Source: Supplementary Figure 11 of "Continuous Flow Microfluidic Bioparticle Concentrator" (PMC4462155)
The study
The authors build microfluidic chips meant to concentrate suspended cells without a centrifuge. Liquid runs through a row of asymmetrically curved focusing units (bottom); at each gap a set share of it is siphoned into a parallel side channel (top). The streams leave by separate outlets: product (focusing side) and waste (siphon side).

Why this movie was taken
It belongs to tests of how input cell concentration affects operation. White blood cells (buffy coat, isolated from blood) enter the 50x device (152 units, 7% siphon) at 5 million cells per mL; tests in this series ran at 500 µL/min. High-speed video, apparently brightfield, single panel, no colour marker. The first frame shows a wide area with posts, probably near the inlet (not named in the paper); the last shows the final focusing units and the outlet split, so the view changes position. Frame rate is not stated, many frames are repeats, and there is no clock or scale bar; the narrowest focusing channels are designed 50 µm wide.

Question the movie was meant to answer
How do cells distribute and move in the focusing and side channels at this input concentration?

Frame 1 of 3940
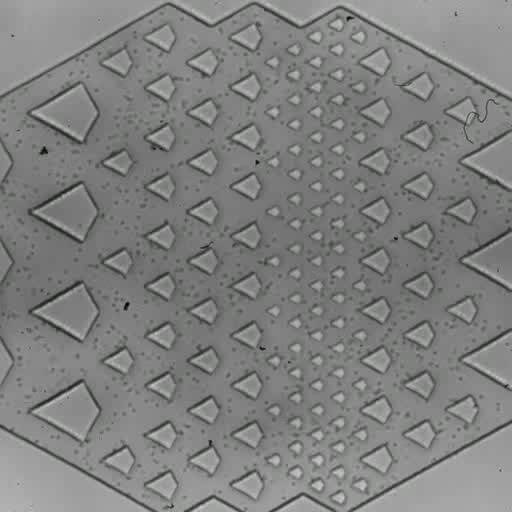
The system is a suspension of human-type white blood cells from buffy coat, probably lymphocytes, granulocytes and monocytes with some leftover red cells, carried passively by flow. Unattached leukocytes round up into deformable spheres, typically about 7 to 15 µm across. In fast flow through curved channels, shear-gradient and wall lift, combined with curvature-driven secondary flow, push such cells toward preferred streamlines, more strongly for larger cells. If they hold a line away from each gap, the siphon removes mainly cell-free liquid and the remaining cells become concentrated. The experiment asks whether this ordering survives at 5 million cells per mL. As siphoning enriches the cells, neighbours may compete for the same streamlines and disturb one another, letting some escape into the side channel.

Here the cells are not yet focused. They appear as small dark dots, visible by refraction and absorption, scattered across the post array with no single-file stream. Most look separate, though some lie close together. The posts probably act as an inlet filter, holding back clumps and fibres while single cells pass; no clump or fibre is clearly caught on them here, and the cells have not visibly clogged the gaps. One frame cannot show cell speed, cell type or viability.

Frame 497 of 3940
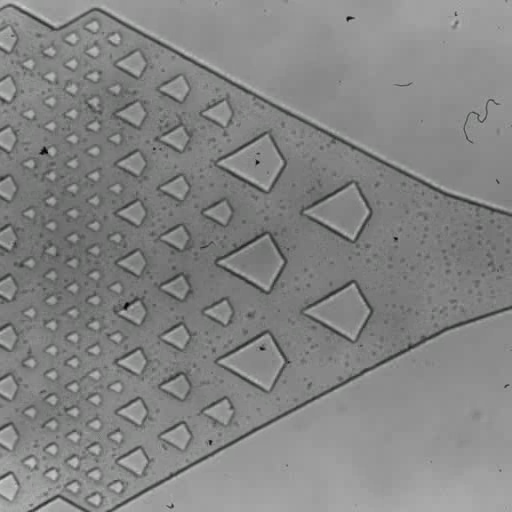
The white cells pass through the post array and reach the narrowing neck still as a dispersed, unfocused suspension. While the view stayed put, the pattern of cells kept changing without visible build-up between the posts, so most cells are apparently passing as separate, non-adherent bodies rather than sticking or clumping. The view then moves toward the neck, where cells lie across most of the width with no single-file stream.

This is expected, because in so wide a chamber the flow is probably too slow for inertial lift to shift cells much across streamlines. The taper should speed the cells up and bring their paths closer together, but with no liquid removed it should not raise their concentration; any denser look in the neck is probably local variation.

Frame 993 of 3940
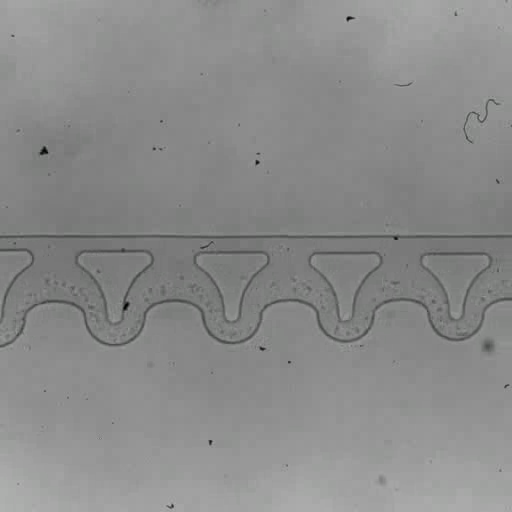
The white cells have begun to shift off the siphon side, though they are not yet in single file. They enter the first curved units, before any side channel, scattered across most of the width. By the last of these bends and the first siphon gaps, the outer part of each wide bend has largely cleared, and the cells travel as a loose, several-cell-wide band nearer the inner wall. In the tight turns they still spread across much of the channel.

Inertial lift plus curvature-driven secondary flow probably causes this, now that the narrower channel has sped the cells up. Each gap therefore draws from a cell-poor layer, and the side channel looks almost empty of cells. The side channel widens as the focusing units shrink, consistent with liquid leaving the main stream, which probably keeps the remaining cells fast enough to stay focused. The band looks denser downstream, as enrichment predicts, but bunching by focusing could also contribute. Crowding has not visibly driven many cells into the siphon here.

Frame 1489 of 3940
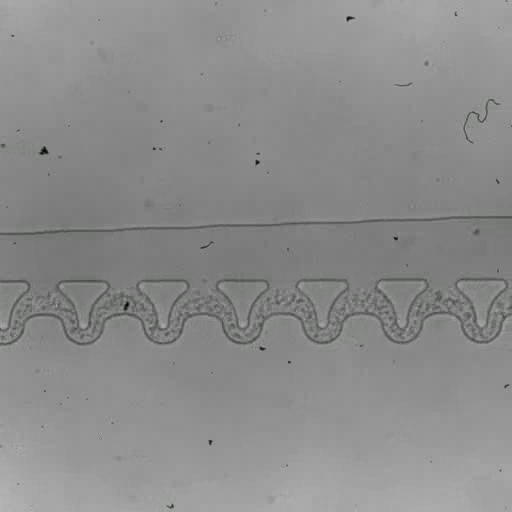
The white cells are becoming concentrated as the view moves downstream: the focusing units now carry many more cells per length of channel, while the widening side channel stays almost empty. Liquid is being drawn off and most cells are staying behind. This strengthens the earlier reading, because bunching alone would crowd one streamline and leave the rest clearer, yet here the cells are dense across nearly the whole width of the tight turns.

In the wide bends the cells still avoid the siphon side, but their band has thickened, and the cell-poor layer at each gap is now thin, with some cells near its edge. Neighbours are probably jostling for the same preferred streamlines through collisions and the flow each creates, so the band broadens rather than tightening into single file. The units stop shrinking at about frame 1350 and keep the same size after that. Until then narrowing should help, since lift strengthens as cells fill more of the width; beyond it, each further siphoning step probably slows the main stream and weakens the lift. Further enrichment could push cells into the siphon, but no clear escape is visible here, and no cells visibly accumulate on the walls.

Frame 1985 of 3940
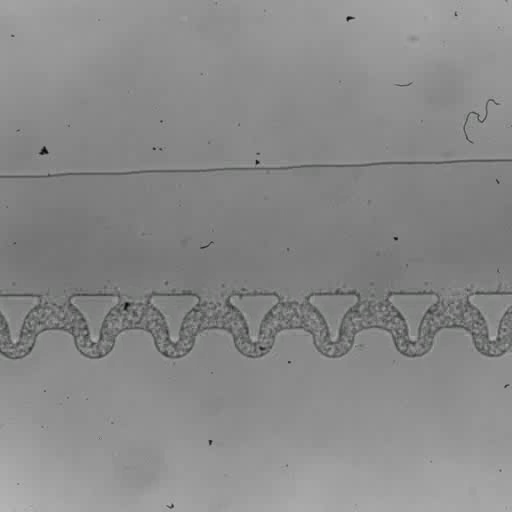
A few white cells now begin to escape with the siphoned liquid, the failure that earlier notes anticipated. As the view moves downstream, the cells pack the tight turns from wall to wall, and the cell-poor layer at each gap becomes thin without disappearing. Single cells first appear in the gap mouths at about frames 1575–1650, then sparsely along the side-channel face of nearly every island.

Two processes probably act together. Crowding makes collisions and hydrodynamic interactions work against lift, as reported for dense suspensions in another curved device (PMC5644225), and displaced cells then sit where each gap draws its liquid. The units also no longer shrink while liquid keeps leaving, so the main stream probably slows, and lift falls steeply with speed. Smaller cells, including leftover red cells, would escape most easily because lift on them is weaker, but identity cannot be read here.

Escapees stay close to the islands, as expected in laminar flow where each gap adds a thin layer along that wall. Nearly all of them change position as a given island crosses the view, so they are travelling, not stuck; only an isolated fixed speck, cell or debris, sits on an island here and there. The rest of the side channel remains nearly clear, so most cells are still retained and enrichment continues.

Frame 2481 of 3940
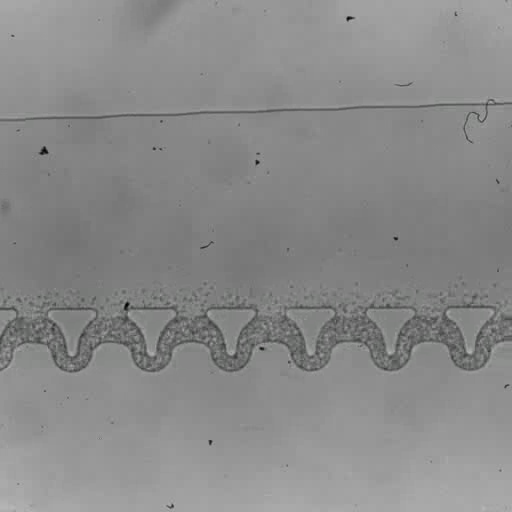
The white cells are now being lost steadily at successive gaps, so further downstream more of them travel out with the siphoned liquid. As the view moves along the device, the single sparse row of escapees beside the islands becomes a loose band several cells deep, while the rest of the wide side channel stays nearly clear.

This fits laminar stacking: each gap probably lays a fresh cell-bearing layer against the islands and pushes earlier escapees outward, with little mixing. Cells beside the islands keep being replaced by others, so this layer is moving, not adherent.

In the focusing units, cells fill the full width of the tight turns, but in the wide bends the dense stream still ends in a sharp edge just inside each gap. Beyond that edge the liquid entering the gap holds only scattered cells, so crowding has thinned the inertial ordering but not abolished it. The main stream also keeps darkening through this stretch, by roughly a third in the tight turns, which supports continued enrichment although overlapping cells prevent a count. Retention is therefore partial: the siphon carries some cells, but far fewer than the stream beside it. Neither channel shows visible clogging.

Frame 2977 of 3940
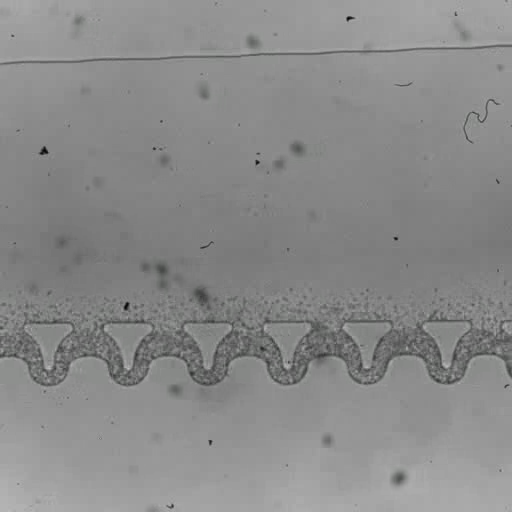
White cells keep leaking through each gap, and the loss builds up downstream. As the view moves along the device, the escaped cells beside the islands become a deeper, denser layer, most crowded near the island faces and thinning outward. The density gradient suggests that liquid siphoned at later gaps carries more cells than liquid siphoned earlier, as expected if the main stream was still enriching while its ordering weakened. The side channel also widens, which may account for some of the layer's depth but not for its greater density.

The rest of the side channel stays nearly clear, so flow remains laminar and cells barely mix across it. In the focusing units, the stream again darkens, by roughly a quarter to a third in the tight turns, so enrichment is continuing with no sign of a plateau, although darkness is not a strict cell count. A sharp edge still separates the dense stream from sparser liquid in each gap, so most cells keep to the inner side of the wide bends. Escapees remain sparser than the main stream, so retention is still partial.

The large blurred spots also lie over solid chip, so they are probably out-of-focus dirt, not cell clumps.

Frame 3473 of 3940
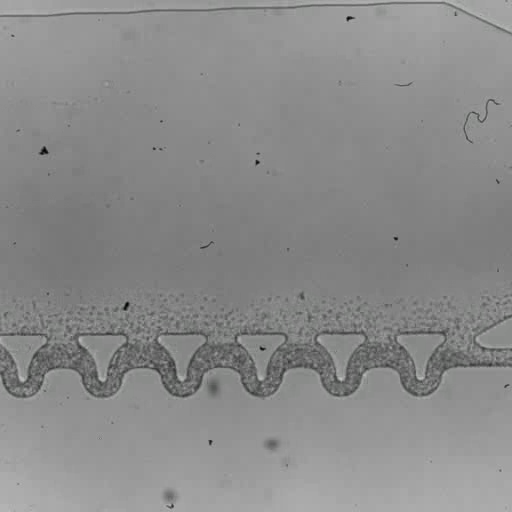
The white cells now reach the outlet split, where their fate is fixed: the crowded main stream enters the narrow product channel, while the escaped layer rises over the divider into the waste side. Over the last units this layer has become modestly deeper and more evenly filled, so leakage evidently continued toward the final gaps. The far side of the waste channel still looks nearly clear, consistent with laminar flow carrying many small losses side by side without mixing.

Cells at the gaps are visibly sparser than in the main stream just beside them, and the edge between the two stays sharp up to the last islands. The main stream has darkened a little further, so the cells were still being enriched near the end. Lift and curvature-driven flow therefore probably still hold many cells away from the siphoned layer, though crowding and the probable slowing of the main stream prevent a clean separation. The product is thus visibly enriched, but at the cost of cells lost to waste; recovery and viability cannot be judged here. Neither outlet entrance shows clogging.

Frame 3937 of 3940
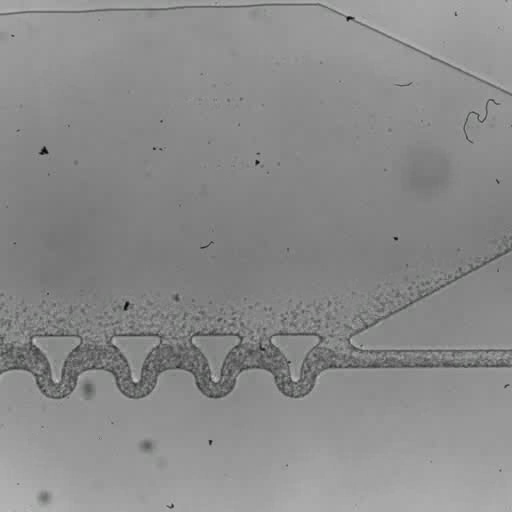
The white cells now leave in two separate streams in what looks like steady operation. Once the view settles on the outlet, individual cells keep changing position, while the escaped layer holds the same depth and density. Leakage is therefore probably a continuing balance between crowding and focusing, not a passing burst or a growing blockage.

Beyond the split, the escapees follow the divider wall as a layer that thins as the waste channel narrows. The flow speeds up there, so neighbouring streamlines squeeze together; thinning need not mean that cells are being lost or actively focused. The retained cells are not spread evenly in the straight product channel: a dense band runs along the half away from the divider, and the half beside the divider carries liquid with far fewer cells. The sharp edge seen at each gap is thus carried into the outlet, which shows that the stream leaves laterally ordered, although not in single file, and that some cell-poor liquid leaves with the product and dilutes it. No cells visibly collect at the divider tip, where slow flow would favour sticking, supporting the view that they remain mostly non-adherent. At this input concentration, the device still concentrates cells, but with visible continuous loss.

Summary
White cells are carried passively by flow. Inertial lift and curvature-driven secondary flow probably keep them away from each gap, so siphoning removes mostly liquid and concentrates the remaining cells. The view travels along the chip, so frame order mainly shows position, and no real times are available.

Cells enter the post array scattered (frame 1). By frame 993 they form a loose band away from the gaps, and the side channel is almost empty. Enrichment follows (frame 1489), until cells crowd the tight turns and a few escape (from about frames 1575–1650). Escapees then build a deepening layer beside the islands (frames 1985–2977), while the main stream keeps darkening almost to the outlet. A sharp edge between dense stream and sparser liquid remains at every gap, so ordering is weakened, not lost. Crowding probably contributes. The units also stop shrinking at about frame 1350 while liquid keeps leaving, so the main stream probably slows, and lift falls steeply with speed (PMC5644225). The layer stays beside the islands because laminar flow mixes it little.

At the outlet (frames 3473–3937) dense cells enter the product channel along its side away from the divider, with sparser liquid beside the divider, while the escaped layer goes to waste. The pattern looks steady there, without visible clogging.

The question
At 5 million cells per mL, cells first travel as a loose band in the focusing channel, never visibly in single file, then fill the tight turns as they are enriched, but still keep off the gap side in the wide bends. The side channel starts nearly empty, then gains a layer against the islands that grows toward the outlet, while its far side stays nearly clear.

The movie answers the distribution part clearly (frames 993, 1985, 2977 and 3937). It answers movement only partly, because there is no time scale, the view moves and cells cannot be followed individually. It cannot give recovery, concentration factor or viability. It also cannot separate crowding from slowing as the cause of loss: both grow along the chip. The paper's other movie, of a shorter device, shows only a sparse row of escapees near its outlet, where the main stream is less crowded, but its input is not known here.

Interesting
First, escapees look slightly smaller than the cells upstream, by about a fifth in apparent area (frames 1985–3374). Loss may favour small lymphocytes or leftover red cells, which would skew the product's cell mix. Confidence is low, because each cell spans only a few picture elements and crowding biases the choice of isolated cells. Flow cytometry of both outlets with CD45, CD235a and lineage markers would test it.

Second, the escaped layer thins away from the islands (frame 2977). If each gap adds liquid next to the islands, its profile records upstream leakage, and would show where retention begins to fail. Confidence is moderate, since mixing and shear-driven dispersion could also blur it. Particle tracking and cell counts across the layer at several input concentrations and flow rates would test it, and would separate crowding from slowing.

Third, crowded cells build no visible deposits on islands or at the divider tip, apart from an isolated fixed speck here and there (frame 3937). They may remain largely unactivated, or flow may simply be too fast for adhesion. In another inertial device, processed human leukocytes kept their viability and surface phenotype (PMC10914517). Confidence is moderate for the lack of build-up and low for its cause. CD11b and CD62L staining before and after passage, plus longer runs and slower flow, would separate these.

